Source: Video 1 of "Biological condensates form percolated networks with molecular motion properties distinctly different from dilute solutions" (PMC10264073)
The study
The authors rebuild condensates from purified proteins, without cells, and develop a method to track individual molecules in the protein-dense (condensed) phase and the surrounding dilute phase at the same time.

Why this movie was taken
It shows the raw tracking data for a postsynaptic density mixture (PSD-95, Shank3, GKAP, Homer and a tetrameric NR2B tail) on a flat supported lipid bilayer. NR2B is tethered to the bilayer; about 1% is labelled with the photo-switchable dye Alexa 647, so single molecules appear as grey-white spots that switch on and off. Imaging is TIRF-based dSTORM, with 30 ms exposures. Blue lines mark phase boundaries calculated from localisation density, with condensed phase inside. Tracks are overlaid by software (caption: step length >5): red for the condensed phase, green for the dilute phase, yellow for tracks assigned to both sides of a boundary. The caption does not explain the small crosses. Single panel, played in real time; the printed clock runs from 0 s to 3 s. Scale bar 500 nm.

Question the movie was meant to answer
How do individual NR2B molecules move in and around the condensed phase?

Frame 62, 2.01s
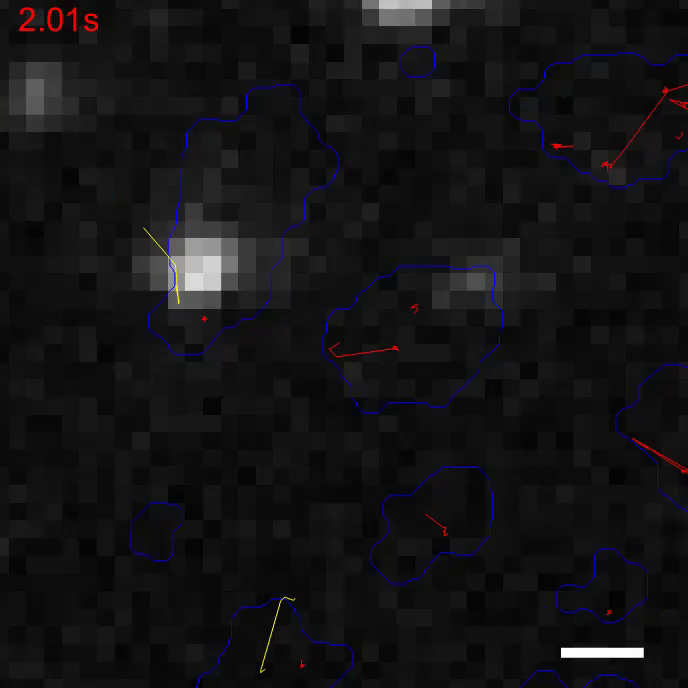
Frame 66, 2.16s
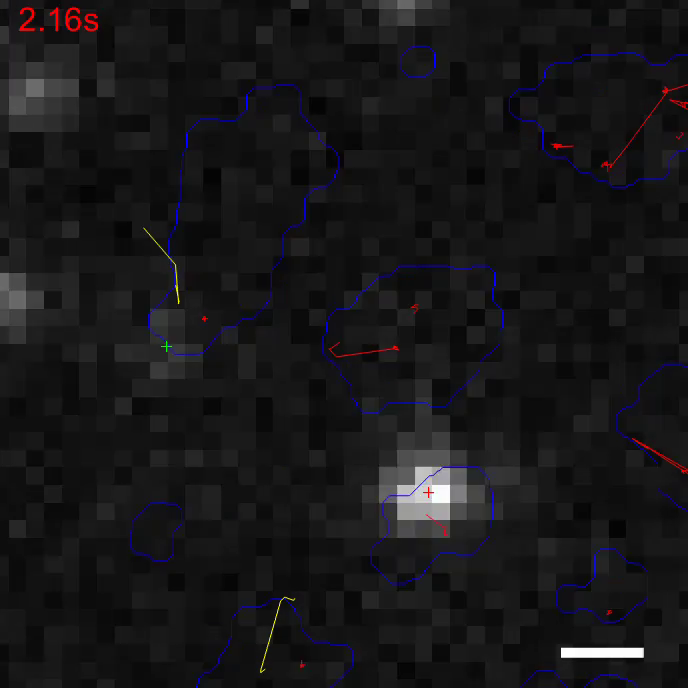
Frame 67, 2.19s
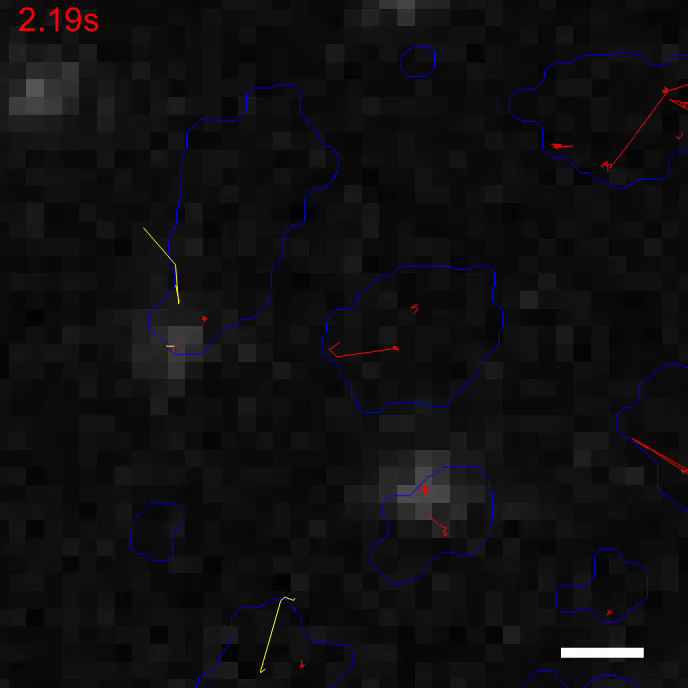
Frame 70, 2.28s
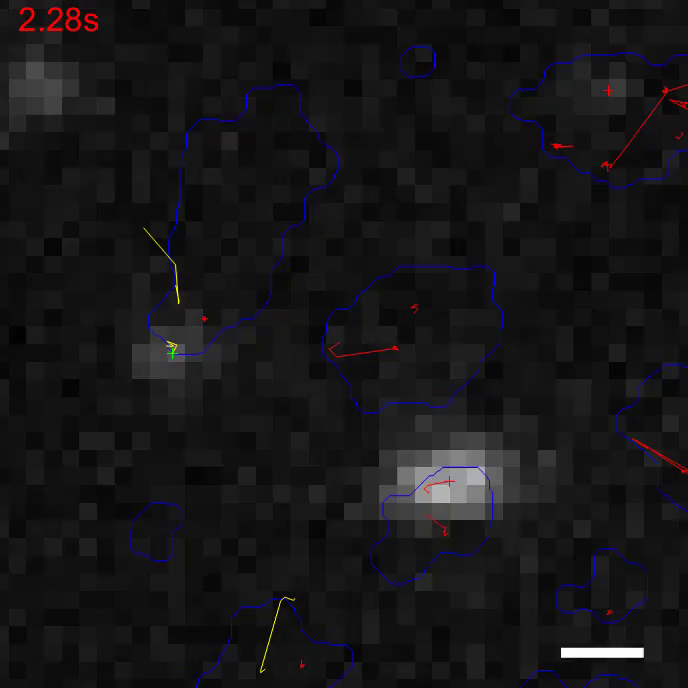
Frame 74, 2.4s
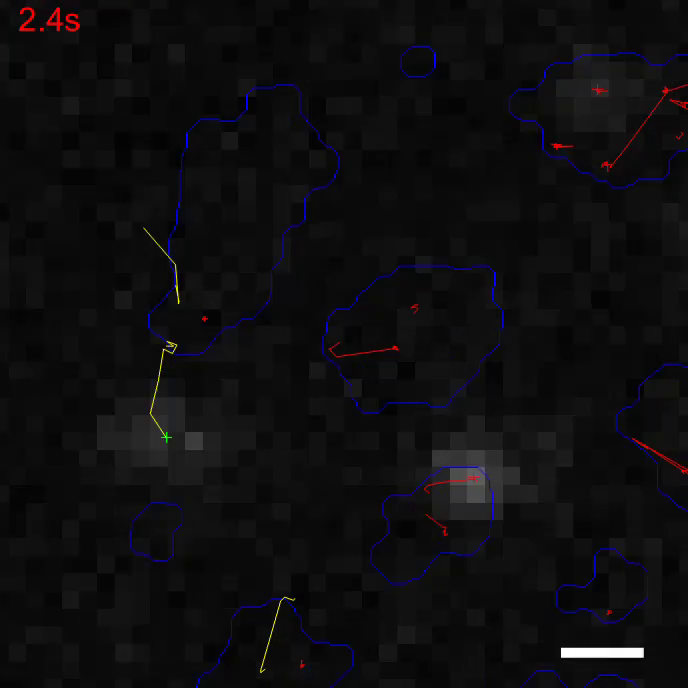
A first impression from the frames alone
An NR2B tail dwells on the condensate rim, then switches abruptly to fast diffusion outside. Seen: a dim emitter stays within about 80 nm of the computed outline from 2.16 to 2.31 s while its label flips between phases. The track then leaves in steps of roughly 150-300 nm and the light follows it to about 2.55 s. Known: a tetrameric tail can bind several PSD-95 molecules, so it must shed several bonds before it moves freely. Inference: the rim may be a separate weakly bound state, with only some sites engaged, through which molecules pass on the way out. This is the movie's best-supported exchange event, and the two-state motion within one trajectory is more informative than the phase label. It is one molecule, and the spot is faint.

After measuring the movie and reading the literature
One molecule leaves a condensate from its edge
In one clear case, a receptor-tail molecule stays at a condensate's edge for at least 0.15 s and then diffuses away about 15 times faster; the paper already draws this track, and whether the edge is a special state cannot be told from it.

First, what could not be tested: there is one clean exit, no other movie, no lower-valency NR2B, and no pooled exit tracks. One comparison also came out against my favoured reading.

NR2B tails on the membrane are held in these condensates by PSD-95 and its partners. The reader saw one tail wait at the edge and then leave fast, and proposed the edge as a separate weakly bound state.

The event is real. My fits to the light in 13 of 13 shown frames match the tracker to within 18 nm. For six frames the molecule stays within about 40 nm of the drawn line (61 nm with a re-traced outline), moving 50-64 nm per frame. It then moves mostly 170-300 nm per frame, with apparent diffusion rising from 0.027 to 0.41 um2/s. Brightness is similar before and after, and only one spot is present in the seven frames after exit. Replacement by another molecule is unlikely, not excluded. The phase label flips because jitter is as large as the distance to the line.

Is the edge special? Its location alone says little. In a simulation of the paper's own confined and mobile states with no edge state, 57-61% of scorable exits followed a slow dwell of this length, and 39-44% had the dwell wholly within 80 nm of the edge. A molecule caught leaving tends to have been trapped near the edge.

Looseness is less comfortable. Among 12 slow tracks linked by one rule, the rim track has the largest jitter: 58 nm rms against 22-51 nm. Four other tracks within 82 nm of a line have 31-51 nm, and seven further away 22-35 nm. That cut was chosen afterwards, and the near tracks tend to be less precisely fitted. An earlier comparison that seemed to show equal jitter was contaminated by dim frames, and I withdraw it. Bond number cannot be seen, so partial unbinding is untested.

The paper already draws this trajectory: track 1 in Figure 2C has the same tangle, step, diamond and descent, and the legend calls it an exchange event. The authors report confined and mobile states and show three density profiles without edge enrichment. I found no dwell or step size resolved by distance from the edge. For RNA in FUS droplets, nanodomain retention before escape has been described.

Commitment: ordinary confinement near an edge followed by escape, about 78%; a looser edge state, about 10%. What remains new is a question, not a finding: is motion looser near the edge in the authors' thousands of tracks?

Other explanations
1) Distinct loosely held edge state from partial unbinding: about 10%. For: location, order of events, loosest of 12 slow tracks. Against: n=1; location expected without it; valency invisible; 3 of 3 published line profiles show no edge enrichment or depletion, though density does not measure dwell. 2) Rim emitter switches off and another dilute molecule is linked: about 5%. For: wide search range, and the authors simulate track assignment errors of roughly 8-9% at their density (Fig 2-supp 1). Against: no gap, similar brightness, one spot in 7 of 7 shown frames after exit. The dilute census (3.67 um2, 92 frames) had 1 non-track detection of 7, giving about 8e-4 for a spot within 300 nm in the right frame, a rough figure resting on one detection. 3) Binding to the bilayer or a small cluster just outside the line, or a misplaced density contour: about 6%; uncertainty of tens of nm cannot be removed. 4) Freely mobile molecule that paused by chance: under 1%; five steps of 64 nm or less have probability about 0.0002 at Dm 0.167 (my calculation).

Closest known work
PMC10264073 (opened in part): nearest; draws this track as an exchange and argues against boundary hindrance. Left over: only the untested question whether motion is looser within about 80 nm of the edge. PMC12047979 (passages opened): an RNA in FUS droplets is held in nanodomains, reaches the boundary, then diffuses rapidly in the dilute phase; nanodomain enrichment at the surface with guest molecules. Same sequence; different molecule, 3D. PMC10526803 (passages opened): mRNA at granule boundaries for at least 20 s in live cells; much longer, interfacial adsorption proposed. PMC11424094 (passages opened): simulated interface resistance by bouncing; about entry, not exit. PMC4956670: abstract seen only.

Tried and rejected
A check's jitter controls mixed dim and crowded frames; my earlier statement that rim jitter was no looser than the interior rested on them and is withdrawn after a check. Outline fills in checks were wrong (patch left open or only partly filled); their distances, areas and a check's simulation are discarded for a check, area 1.12 um2. Frames 1-6 tried as a second exit: light remains inside while light appears outside. Entry at frames 9-15: viewed in part, cut by my crop, not measured. Whether the rim emitter is the earlier tip emitter returning from a dark state cannot be decided, so 0.15 s is a minimum dwell. Searches 16-18, 23-24, 27, 29-30 found no rim-state report for PSD condensates; weak evidence of absence.

